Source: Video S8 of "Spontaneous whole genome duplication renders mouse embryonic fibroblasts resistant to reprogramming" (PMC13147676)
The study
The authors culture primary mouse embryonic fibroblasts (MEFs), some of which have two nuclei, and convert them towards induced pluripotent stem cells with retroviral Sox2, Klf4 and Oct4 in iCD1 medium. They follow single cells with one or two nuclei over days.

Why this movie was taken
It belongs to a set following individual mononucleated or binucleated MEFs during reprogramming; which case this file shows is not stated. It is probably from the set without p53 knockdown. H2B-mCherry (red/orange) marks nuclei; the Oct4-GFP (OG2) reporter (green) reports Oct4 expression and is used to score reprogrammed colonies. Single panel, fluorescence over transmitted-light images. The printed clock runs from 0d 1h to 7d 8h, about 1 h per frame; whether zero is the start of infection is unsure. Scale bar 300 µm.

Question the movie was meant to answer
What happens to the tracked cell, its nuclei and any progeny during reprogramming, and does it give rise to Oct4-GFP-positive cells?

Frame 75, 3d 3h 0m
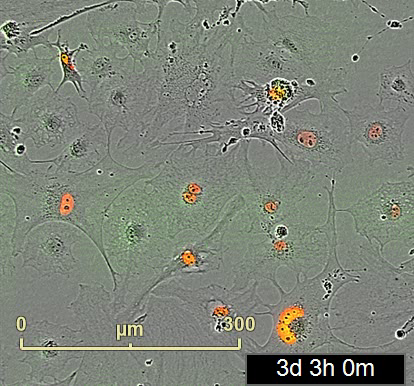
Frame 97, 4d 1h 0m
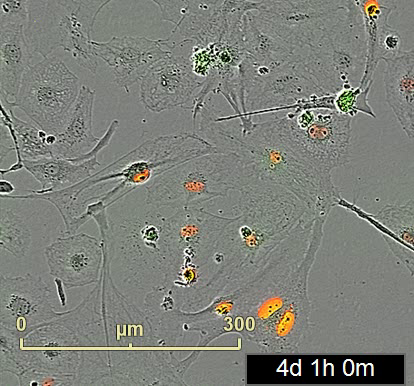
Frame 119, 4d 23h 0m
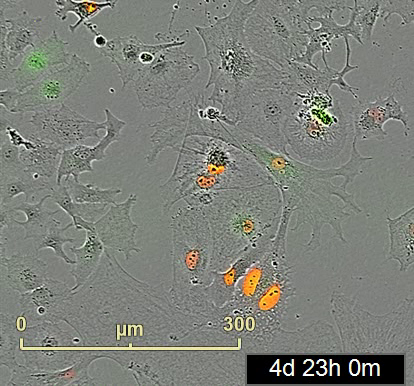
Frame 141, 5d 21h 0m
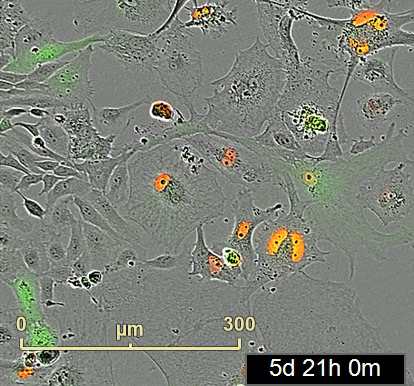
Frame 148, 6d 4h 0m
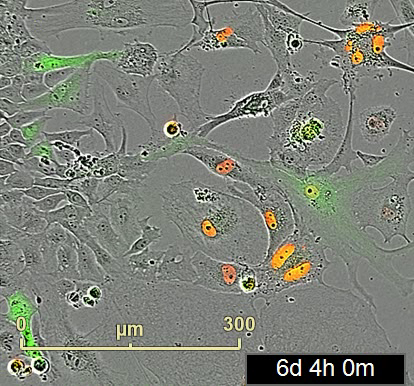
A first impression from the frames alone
Paired nuclei repeatedly remodel (horseshoe, parallel, V, facing crescents) around one persistent granular centre. Frames: the nuclei form a horseshoe (2d 18h to 3d 9h), part into parallel ovals (3d 19h to 5d), splay into a V (6d 2-10h) and end as facing crescents nearly enclosing a granular zone (6d 22h to 7d 8h). Concave faces point at the same granules through most of this. Established: microtubules, Golgi and lysosomes gather at the centrosome, and nuclei can be indented by cytoskeletal forces. Inference: one dominant cell centre, perhaps clustered extra centrosomes, organises both nuclei and bends them more as the cell draws in its edges. Confinement by shrinking cytoplasm alone is an alternative.

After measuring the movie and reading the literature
Twin nuclei bend around one granular patch
In one giant mouse fibroblast with two nuclei, the nuclei wrap around a patch of granules, straighten for about two days and then bend again into facing crescents; what bends them was not tested, and nuclei bending around such a patch is already known.

What bends these nuclei was not tested: there are no markers or drugs, and cell area could not be measured. What follows is one well-measured cell.

A very large fibroblast at the lower right carries two bright nuclei through the week. It is a bystander: the movie is Case 4 of Fig. 2B (labels equal to the clock minus two days), whose arrows follow another cell. The text I read does not mention nuclear shape.

The first reader's sequence is real. Until about frame 62 the nuclei are rounded or oval and granules scatter around them. Granules then appear between them and they swing into a horseshoe (64-86), part into parallel ovals (87-139), open into a V and end as facing crescents. Solidity is 0.94, then 0.97, then 0.92 and 0.86. The horseshoe is partly two nuclei set at an angle and differs little in solidity from the frames before it (0.95); the late crescents are the firm bending. From frame 64 the gap is richer in granules than the outer rim in 100 of 100 usable frames, against 3 of 7 before. So a granular patch between the nuclei is supported; that it is the same material throughout is inferred.

The patch is there while the nuclei are straight, so it is not sufficient to bend them. In this cell both bouts go by eye with a narrow cell (2 of 2), and projected nuclear area is lowest in both. But the horseshoe outlasts the tight edge, the tight edge at 62-63 comes before any horseshoe, and a cell in MOESM6 has bent nuclei in apparently broad cytoplasm. The spread binucleate in MOESM7 looks convex, but its measured solidity overlaps the bent values, and its gap is also mildly enriched in 10 of 13 frames. I still slightly favour an organelle cluster plus squeezing (0.45), with microtubule pulling (0.3) close behind.

The arrangement recurs in 1 of 5 other movies (MOESM6; gap enriched in 4 of 5 measured frames) and by eye in a second multinucleate cell here. The bend-straighten-bend cycle recurs in none.

The kind of event is known: in cytomegalovirus-infected cells a kidney-shaped nucleus wraps round an organelle body on the microtubule organising centre, with dynein proposed (passages opened). Abstracts also report actomyosin-driven invagination negatively regulated by microtubules and Golgi gathering at the centrosome. What is left as new is the reversible time course in one live binucleate. Modest interest.

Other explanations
1. Pulling by microtubules and dynein from one shared centre without confinement (about 0.3). For: opposed concave faces with one patch between; bent nuclei in an apparently spread MOESM6 cell; the dynein mechanism proposed in cytomegalovirus infection. Against: the patch is there for about 50 h while the nuclei are straight, so its presence alone is not enough. No marker or drug test.
2. Narrowing cytoplasm alone, granules being passive filler (about 0.15). For: timing in this cell. Against: granules enriched in the gap also when nuclei are straight (0.27 v 0.05); MOESM6.
3. Build-up of lysosomes or vacuoles in a stressed polyploid cell indenting the nuclei (about 0.09). For: the multinucleate neighbour turns vacuolated. Against: this cell is alive at the end; the paper reports no rise in SA-beta-gal or ROS in binucleates. No lysosome marker.
4. Overlay, sharpening or focus artefact (about 0.01): shapes are continuous over many hours.
Clustered extra centrosomes are a version of rival 1 and are wholly untested.

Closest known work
Nearest paper opened (passages only): PMC3447744. In cytomegalovirus-infected cells an enlarged kidney-shaped nucleus wraps round a juxtanuclear secretory/endosomal body on the microtubule organising centre, with dynein proposed to pull it. Same: concave nucleus facing an organelle cluster. Different: viral, markers used. Left as new: the time course bent, straight, bent in one uninfected-by-cytomegalovirus binucleate sharing one patch, n = 1 cell.
Not opened, abstracts only: PMC7290758, Golgi compact at the centrosome in G1 and spread round the nucleus in G2; PMC10076026, actomyosin-induced nuclear invaginations negatively regulated by microtubules; PMC3208627, p53-dependent centrosome clustering in tetraploid cells, mitosis; PMC7725499, centrosomal proteins and Golgi tied to the nuclear envelope.
Eight searches found no paper on this time course in binucleated fibroblasts; they match titles and abstracts only.

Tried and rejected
Cosine between concavity and granule centroid: near 0.8-1 in most sampled frames with a detected concavity, but 0.4 at frame 81, and biased because the granule window was centred on the pair; dropped. Many frames had no detectable concavity in one or both nuclei. Replaced by gap-versus-rim density, which finds no enrichment in 57-63. K-means splitting of fused nuclei (64-86) is approximate. Cell area against curvature: not measured; narrowing is judged by eye. MOESM6: 1 of 5 two-nucleus frames has no gap excess (frame 90, 0.21 v 0.22). MOESM7: 2 of 13 separately segmented frames lower, 1 equal; solidity as low as 0.81 in separate masks and 0.81-0.89 in merged masks at 150-168, although the nuclei look convex; nucleoli and merging probably notch the masks. Its threshold (80) differs from the main one (95), so values are not directly comparable.

